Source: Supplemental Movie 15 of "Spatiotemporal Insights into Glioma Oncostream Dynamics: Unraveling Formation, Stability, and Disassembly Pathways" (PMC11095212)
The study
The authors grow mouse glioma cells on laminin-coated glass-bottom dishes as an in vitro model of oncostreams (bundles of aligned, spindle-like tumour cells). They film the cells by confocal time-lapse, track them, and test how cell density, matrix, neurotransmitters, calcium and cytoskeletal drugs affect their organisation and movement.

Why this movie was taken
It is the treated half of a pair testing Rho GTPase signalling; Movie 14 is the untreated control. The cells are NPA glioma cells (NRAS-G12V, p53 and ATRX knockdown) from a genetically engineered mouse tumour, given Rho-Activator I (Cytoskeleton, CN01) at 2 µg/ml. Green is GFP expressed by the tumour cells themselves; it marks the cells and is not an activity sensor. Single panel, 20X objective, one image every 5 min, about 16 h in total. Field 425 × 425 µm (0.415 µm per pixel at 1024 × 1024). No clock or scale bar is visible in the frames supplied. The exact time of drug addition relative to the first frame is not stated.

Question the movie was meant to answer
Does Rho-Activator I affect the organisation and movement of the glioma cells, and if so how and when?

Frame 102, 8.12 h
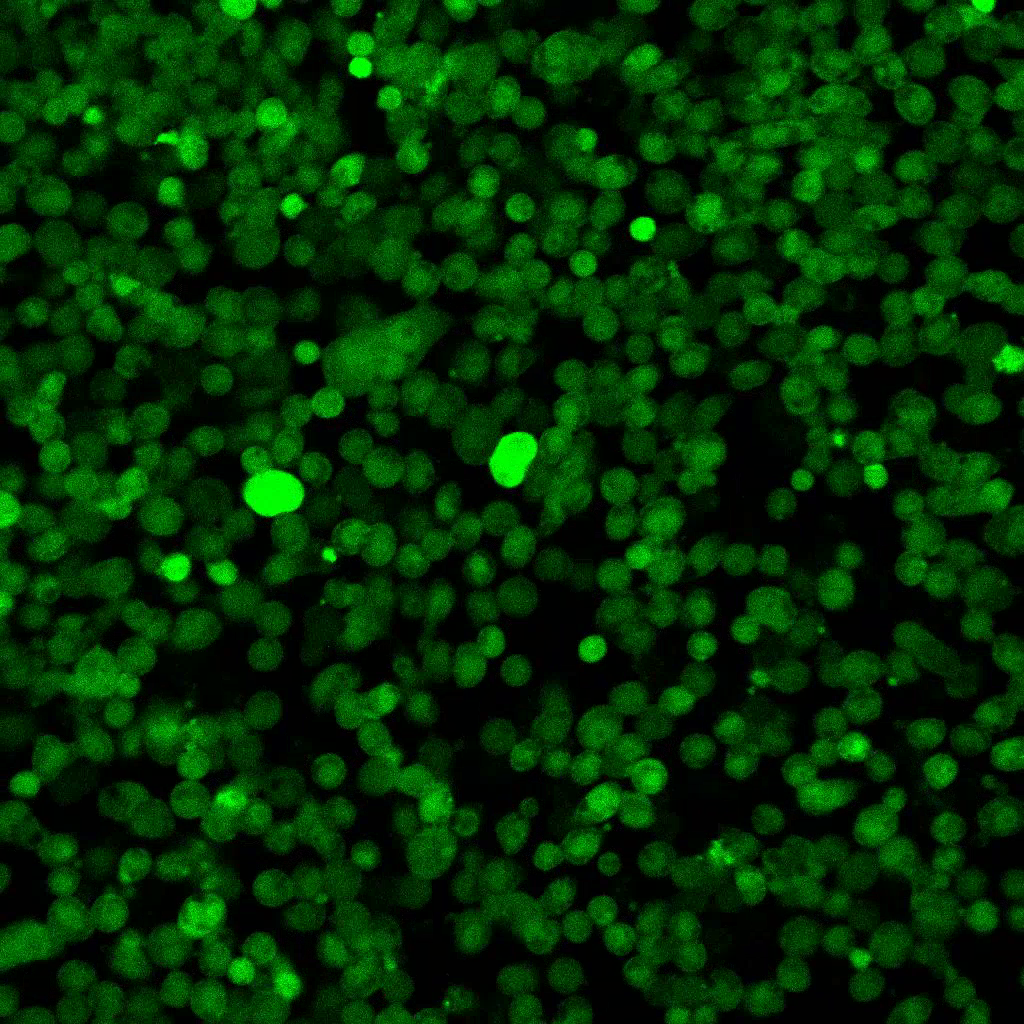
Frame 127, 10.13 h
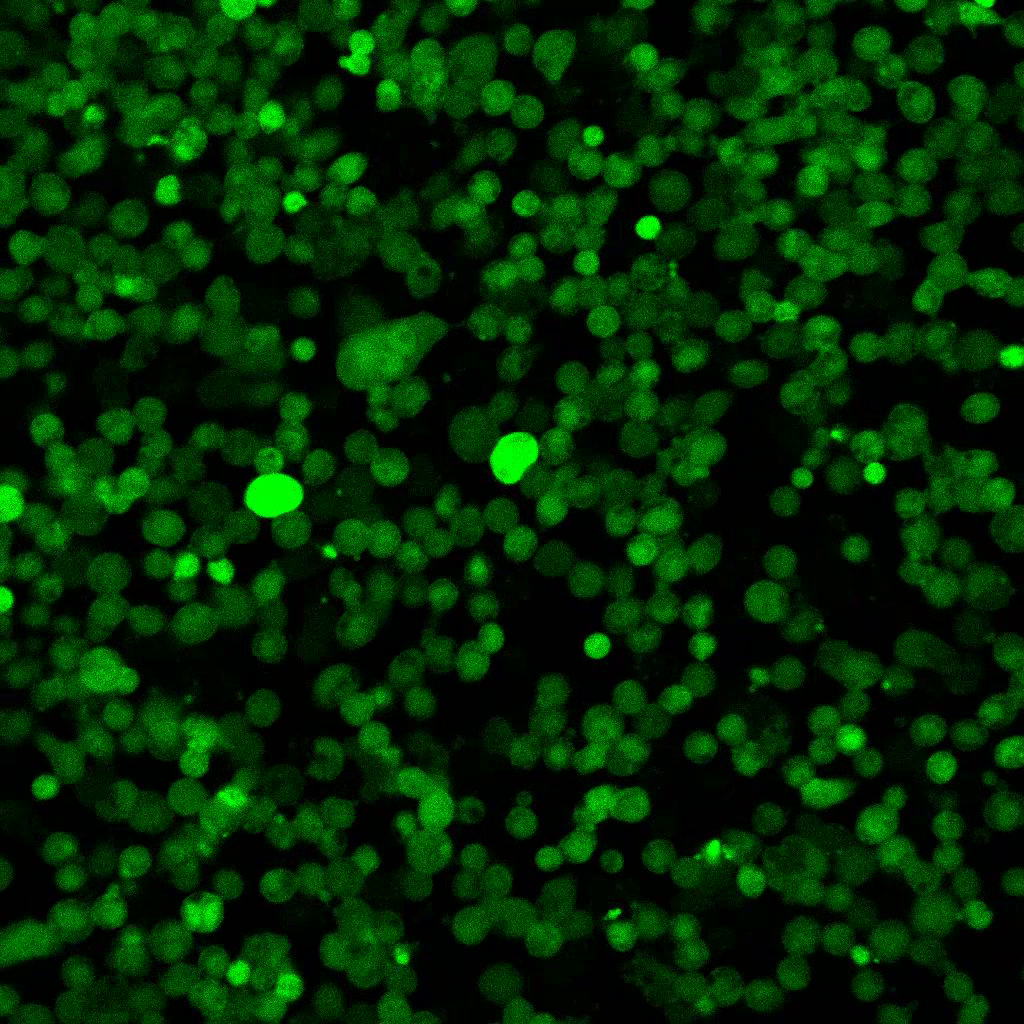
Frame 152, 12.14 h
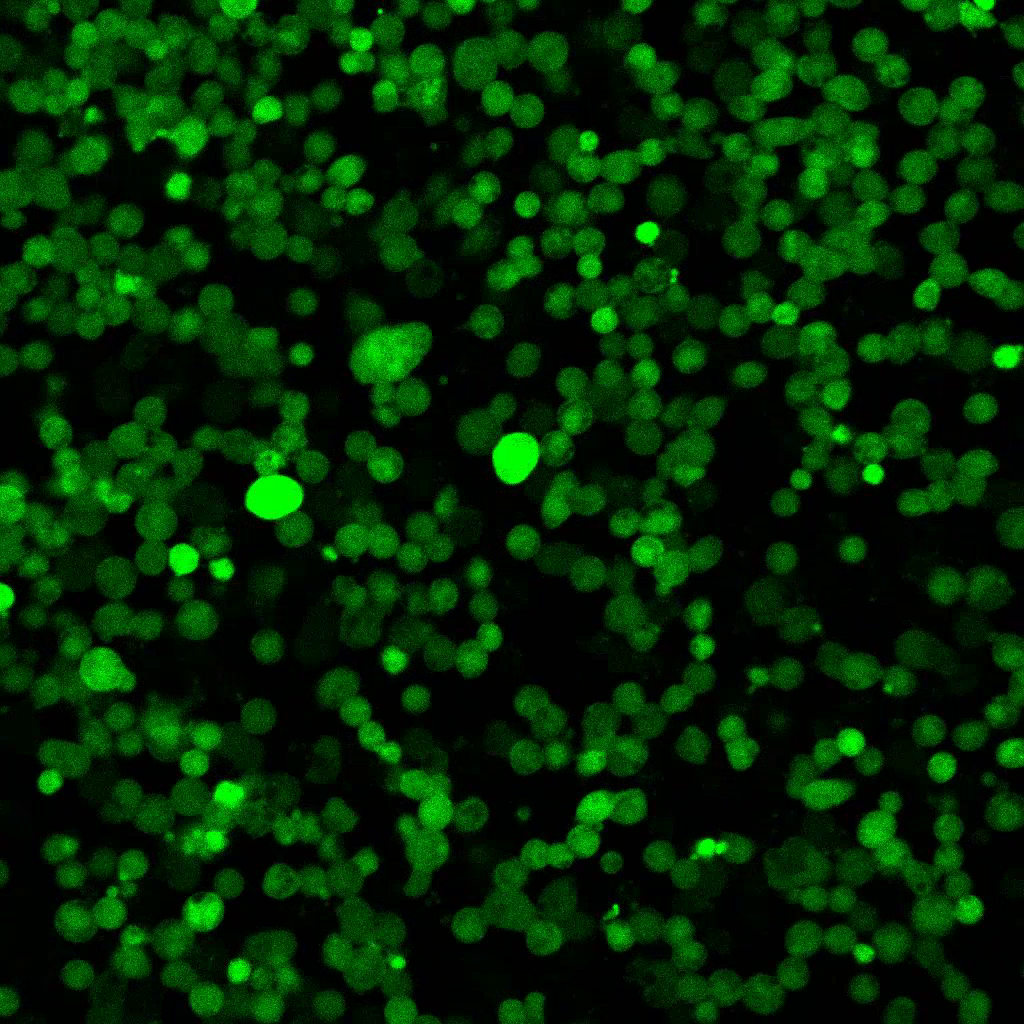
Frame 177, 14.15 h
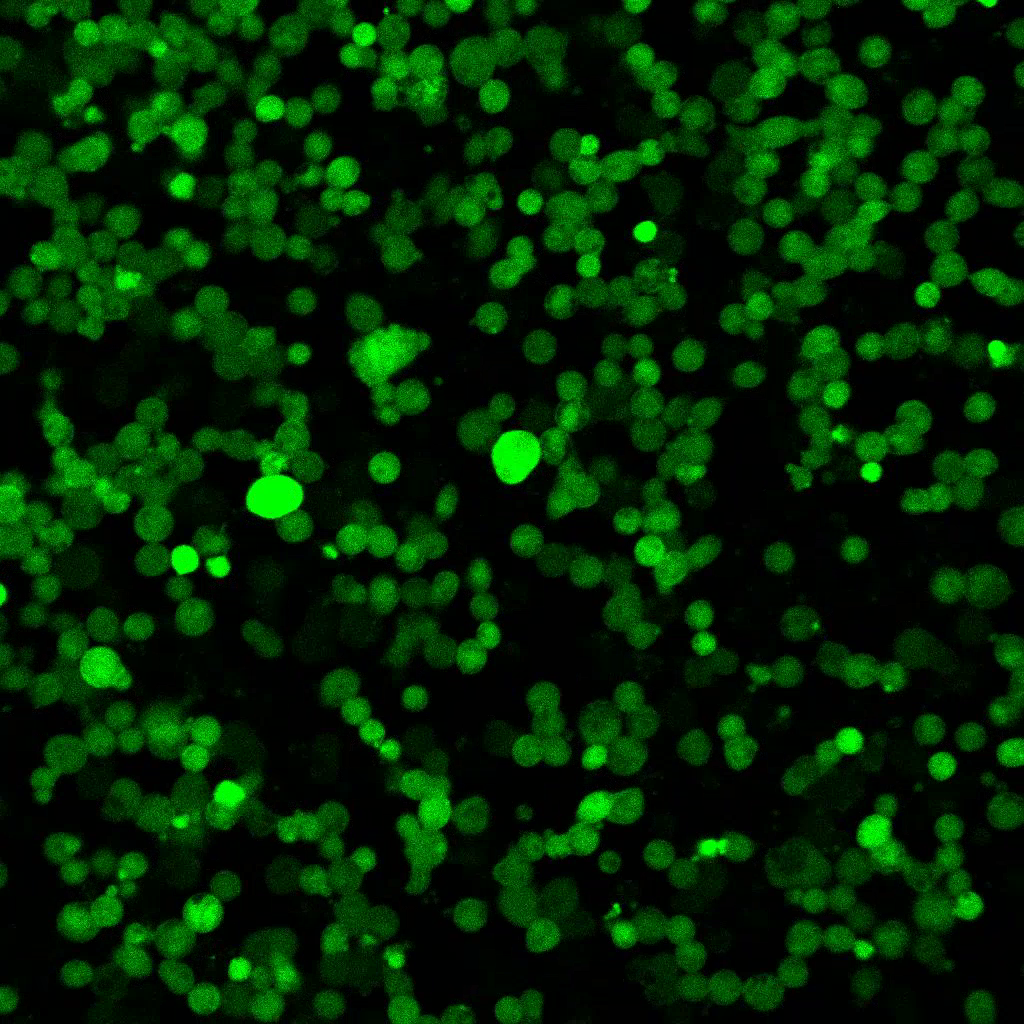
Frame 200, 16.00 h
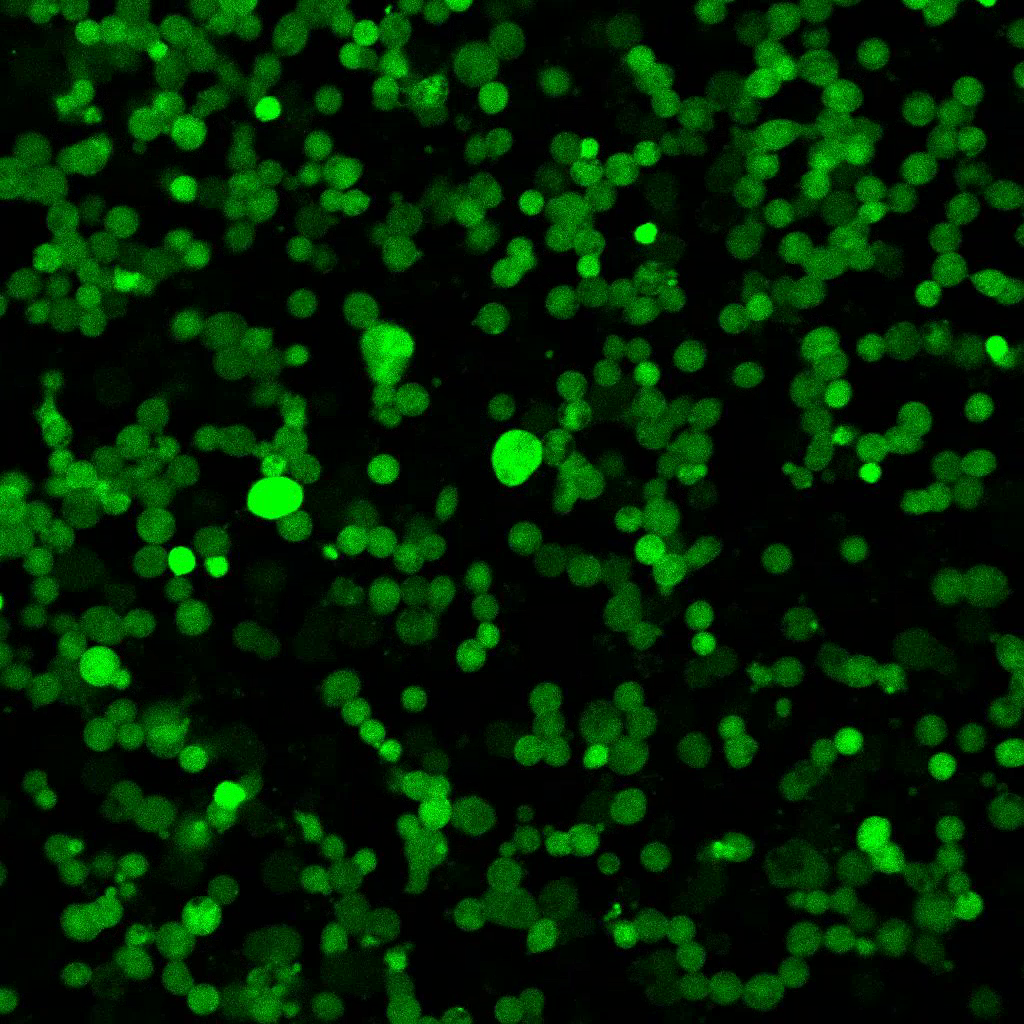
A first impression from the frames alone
Bead-like rows of rounded cells seem to run across the original spindle axis, as if side contacts outlast end contacts. Seen: from about 9 h a row of discs stands out below and left of centre and keeps its order to the end while neighbours disappear. Its axis slopes opposite to the steep spindles that filled the same region in the first 1-2 h. The notes explain the rows as preserved neighbour positions, but an alignment retained from the stream should run along the old axis. Inference: each spindle shortened along its long axis, so gaps opened end to end while flank-to-flank contacts survived, turning an aligned bundle into transverse strings of beads. That would imply side-side adhesion stronger than tip-tip or matrix adhesion. Only one row was compared clearly by eye, and chance persistence among random losses is possible.

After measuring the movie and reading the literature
Rows of rounded cells show no favoured direction
One row of rounded tumour cells lies across the direction the cells first pointed in, but over this one filmed field touching cells show no overall direction, and side contacts were not seen to last longer than end contacts through the movie.

In this one field under Rho-Activator I, aligned glioma spindles shorten into discs and thin out; in the untreated control they stay elongated. The first reader saw a bead-like row crossing the old spindle axis and proposed that flank contacts outlast tip contacts.

The one row is real. Its four discs were traced to frame 60 close to where they end. It points at 52 deg where the spindles pointed at 117 deg. It is not simply inherited: at frames 72-96 the string was nearer vertical and included a bright cell that later moved off. The lower-right row offered as a further case is 7.5 deg from the old axis, in a weakly ordered patch, and the few ordered contacts there run along the axis.

The general claim needs two measurements. First, contact direction: among touching pairs from frame 114 on, alignment with the starting axis is within noise of zero, for 53 of 54 analysis settings. At frame 200, n=171, a 20% across-axis excess would have been caught 96% of the time, a 10% excess only 31%.

Second, contact survival: from frame 60 to 200, 17/26 contacts across the axis and 17/24 along it survived; from frame 80, 20/27 and 29/38. Judged by each cell's own shape, flank against tip was 23/31 v 17/28 and 17/27 v 32/41, so the sign flips. Spacing along the axis shrank while spacing across widened, so end-to-end gaps did not open on average. Sample sizes leave room for an advantage of about 20 points by axis and 35 by shape.

Several results favour the reader. Flank survival was numerically higher over frames 60-100 (strict 28/36 v 16/29, p=0.07) and 80-100 (35/41 v 39/56, p=0.09), before reversing at 80-140. First neighbours were weakly side by side at frames 60-80. Long straight strings leaned across the axis at frames 190-200 (6 of 9 at frame 200, p=0.03), but along it at frame 130, and shorter ones did not lean.

Rows are commoner than random deletion from frozen positions predicts (11 v 1.3 +/- 1.0), although hazy early segmentation weakens that null. I infer direction-blind cohesion or regathering. Junction strength was not imaged, so the mechanism is untested.

The paper reports disorganisation and slowing. Figure S6K displays the rows without comment, and S6T shows a roughly circular neighbour ring in a different reference frame. One striking row, no demonstrated rule.

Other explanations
1. Flank contacts outlast tip contacts (the reader's). For: 1 named row, 6 of 9 long strings at f200, short-term flank hints. Against: isotropic pairs, strings along the axis at f130, no lasting survival difference in 49-118 tracked pairs, end-on spacing that shrinks. About 8% as a general rule; an advantage of up to about 20 points by director, or 35 points by own shape from f60, lies within the 95% intervals.
2. Positions retained along the old axis. For: strings at f130 and the few ordered lower-right contacts. Against: no net alignment at f114-200. About 4%.
3. Purely random loss from frozen positions. Against: 11 strings v 1.3 +/- 1.0; hazy f100 segmentation may undercount contacts, so this null is weak. About 8%.
4. Transient side-by-side packing of still-elongated cells at about 5-6.5 h: plausible source of the weak f60-80 excess, compatible with the best explanation; not separately tested.

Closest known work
PMC11095212 (passages and Figure S6 opened): nearest; same movie, stream loss and slowing. Left over: orientation of contacts relative to the original spindle axis, which here is a null result.
PMC7244185 (passages opened): ellipse model of glioma streams in which nearby cells orient perpendicular to the line joining them, with no adhesion term. It resembles the weak early side-by-side excess; differs in modelling motile ellipses, not rounding.
PMC10165398 (passages opened): interphase rounding via ROCK-dependent cortical remodelling after partial loss of substrate adhesion. Same kind of rounding; passages read do not treat rows or neighbour direction.
PMC9232499 (abstract only): oncostreams in glioma.
PMC3398657 (abstract only): CNF1 Rho activation strengthens HeLa matrix binding, the opposite sense to the thinning seen here.
Seven searches returned no title or opening on rows of rounded cells across a former spindle axis.

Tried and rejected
Centroid linking lost most cells (3-17 pairs reached f200) and was replaced by template tracking; forward-backward agreement was 160 of 174 matched, from 291 backward tracks, and strict tracks left only 49-80 pairs at f200. A first strict re-test returned nothing and was rerun. Positive pair alignment at f20 (S 0.27) was set aside because splitting of elongated cells can produce it. Late long-string p values of 0.03-0.05 were not taken as proof: 9-14 strings, overlapping frames, 40 tests, opposite lean at f130. Of traced f200 contacts, 29% were over 40 px apart at f60 and 15% at f100; tracking swaps could inflate this.

